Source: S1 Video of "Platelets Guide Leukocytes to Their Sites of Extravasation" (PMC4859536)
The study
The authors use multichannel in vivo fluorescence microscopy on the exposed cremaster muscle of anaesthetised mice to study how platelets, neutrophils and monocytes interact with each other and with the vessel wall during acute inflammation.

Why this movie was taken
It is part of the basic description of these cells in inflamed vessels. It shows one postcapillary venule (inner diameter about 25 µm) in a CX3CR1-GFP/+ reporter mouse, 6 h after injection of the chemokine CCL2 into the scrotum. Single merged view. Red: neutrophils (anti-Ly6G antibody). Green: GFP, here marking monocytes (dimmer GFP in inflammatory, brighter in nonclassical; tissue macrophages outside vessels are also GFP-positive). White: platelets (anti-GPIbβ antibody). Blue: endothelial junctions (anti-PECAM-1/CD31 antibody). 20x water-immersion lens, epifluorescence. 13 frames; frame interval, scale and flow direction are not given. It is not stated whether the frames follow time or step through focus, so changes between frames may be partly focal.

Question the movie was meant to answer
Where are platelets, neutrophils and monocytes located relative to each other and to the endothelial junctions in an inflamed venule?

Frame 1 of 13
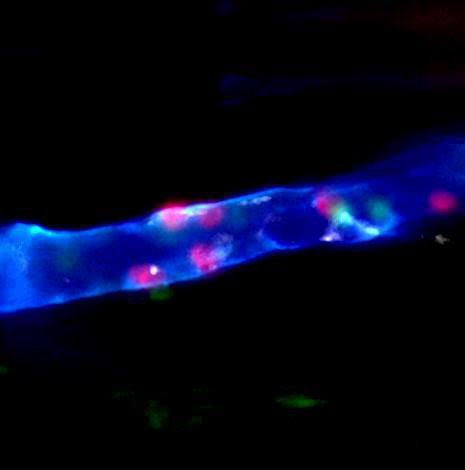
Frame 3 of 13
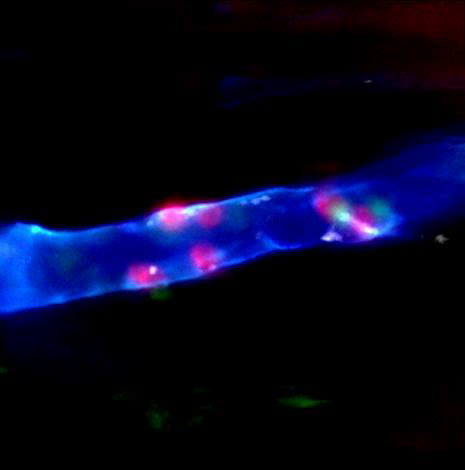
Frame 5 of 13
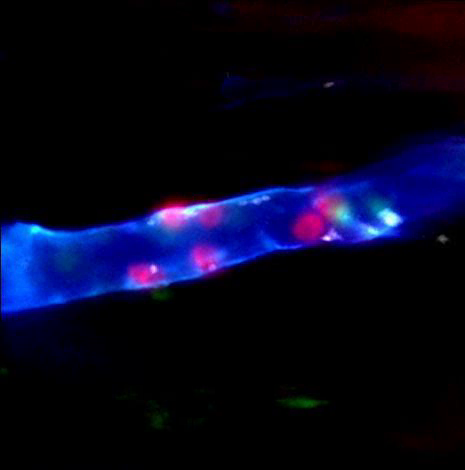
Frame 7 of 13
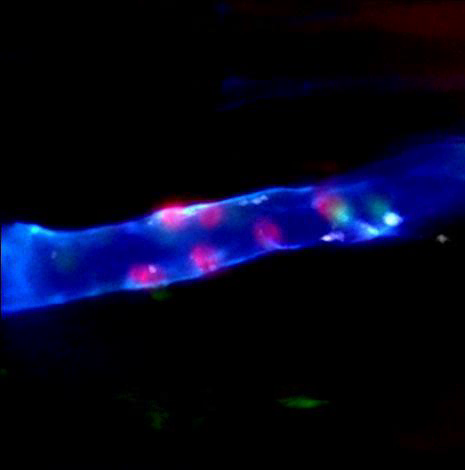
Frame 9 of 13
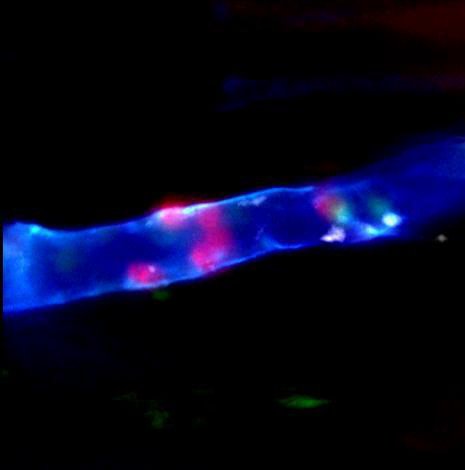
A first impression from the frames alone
Adherent neutrophils and GFP cells sit in adjoining pairs or short rows with platelets between or beside them. Seen: in the cluster a neutrophil overlaps one GFP cell in every frame, and a GPIbβ band links that cell to a second GFP cell. In frames 12-13 the adherent pair on one wall is flanked by a GFP cell at each end, so the row reads GFP, neutrophil, neutrophil, GFP. Sharing focus supports similar depth. Known: activated platelets carry P-selectin, which binds PSGL-1 on both leukocyte types. Inference: platelets may join the two types at shared sites, or all may prefer the same activated endothelium. The two lower-wall neutrophils have no equally clear intraluminal GFP partner, so pairing is not universal.

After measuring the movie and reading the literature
Monocytes beside neutrophils in one inflamed venule
In one inflamed mouse venule, three of four monocyte-like cells stuck to the wall appear next to or partly over a neutrophil, no more often than chance could give in this one view, and the source paper already reports such contacts.

The tests that would make this pairing special did not succeed. In one venule, 3 of 4 stationary GFP cells have a neutrophil within about a cell width, and 3 of 5 neutrophils have a GFP neighbour. Random placement gives as many close pairs in 15-26% of trials, and shuffling cell types over the nine sites gives p=0.19. Only a strict exclusion rule, which the real pairs break, gives p=0.03. Depth contact and causation cannot be tested in this merged epifluorescence view.

What is seen is nevertheless largely what the first reader described. In the right-hand cluster a neutrophil and a GFP cell overlap in projection, centres about 19 pixels (roughly 6 µm, scale inferred) apart. On the upper wall, after refocusing, two neutrophils have a GFP cell at each end, at 18 and 30 pixels. Both lower neutrophils lack an intraluminal GFP neighbour within 50 pixels, as the reader said. They also carry the clearest platelet spots, so platelets are not sufficient for pairing here.

Three details do not survive. The cluster's second GFP cell is about 19 µm from any neutrophil. The band said to be GPIbβ is mostly blue-cyan like the vessel wall, so it is largely a junction with some platelet signal. Common focus does not tie leukocytes to platelets: as focus moves, the cluster neutrophil sharpens while the band and the platelet foot fade or blur. Contact is possible but not shown.

In S2, touching neutrophil-GFP pairs appear briefly by eye. My automated test found fewer close pairs than its null in S2 and S4, but it was not validated on a known pair. S3 has no visible GFP.

The general phenomenon is the source paper's own. It states that most adherent neutrophils contact platelets and that neutrophils and inflammatory monocytes colocalise. Figure 6A pictures two neutrophils flanked by GFP cells and plots about half of adherent monocytes touching neutrophils, falling to about 10% with L-selectin blockade and 30% with PSGL-1 blockade. Platelet depletion nearly removes adhesion of both types from small venules; neutrophil depletion shifts monocytes to larger ones. The platelet-bridge idea is thus the paper's conclusion, with direct leukocyte contact added. Shared preference for junctions remains a rival, since nearly all three cell types sit there.

Limits: I found no randomised-distance test in the parts read; the plotted platelet-monocyte value, about 43%, is below the text's 'majority'; Figs 3 and 5 and some supplements were not opened. The finding is ordinary for this paper.

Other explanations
A. Chance crowding of nine cells in a narrow lumen seen in projection. For: p=0.15-0.26 for placement, 0.19 for type shuffle; 0.5 NA epifluorescence separates depth poorly. Against: the paper's antibody blocks reduce contacts in many venules, which does not rule out chance in this one. About 25% as main cause here.
B. All three prefer the same endothelial patch (junction, vWF, adhesion molecules) without bridging. For: over 95% of platelets, ~80% of neutrophils and over 90% of iMOs lie at junctions; the band here is largely junction-coloured. Against: blocking L-selectin or PSGL-1 lowers neutrophil-iMO contact, though this could also act through the endothelium. About 22%; it can also act alongside the best explanation.
C. Colour mixing (white adds to red and green, the wall is cyan), so a 'GFP cell' is junction plus red. For: strong green in the wall. Against: GFP bodies stay round while the wall defocuses in frames 12-13. About 3%.

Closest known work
PMC4859536 (source, opened): nearest. Same cells, tissue and stimulus; reports and quantifies neutrophil-iMO, platelet-neutrophil and platelet-iMO contact, with antibody blocks and depletions. What is left as new: only the GFP-N-N-GFP order of one row, and that resembles its Fig 6A. It gives no chance model in the parts read.
PMC9672103 (opened at search terms): cremaster neutrophil exit hotspots, about 70% near mast cells; a different, perivascular cause of clustering, with no monocyte-platelet triad in the passages read.
PMC5437312 (opened at search terms): L-selectin/PSGL-1 drives neutrophil-neutrophil aggregation in mutant mice; the same bond, but not adherent neutrophil-monocyte pairs.
PMC10503216 (ICAM-2 and diapedesis hotspots) and PMC3898614 (Ly6C-low monocytes recruit neutrophils in kidney): abstract openings only, not opened.

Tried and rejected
Reading the bright band as pure GPIbβ: rejected on colour against an isolated platelet and the wall. Treating 13 frames as repeats: rejected, same cells. Shared depth of cells and platelets: not supported by focus profiles. Non-random pairing: placement and label tests not significant, except under a 24 px exclusion that the observed pairs violate. At a 42 px neighbour threshold unlike contacts are 3 of 5, p=0.60. Automated pairing in S2 and S4: below its null, but unvalidated. Automatic M2 tracking in frames 4-10 jumped to a transient bright ball near x=388-390, so those positions were discarded. Six literature searches found no separate paper with this exact triad.

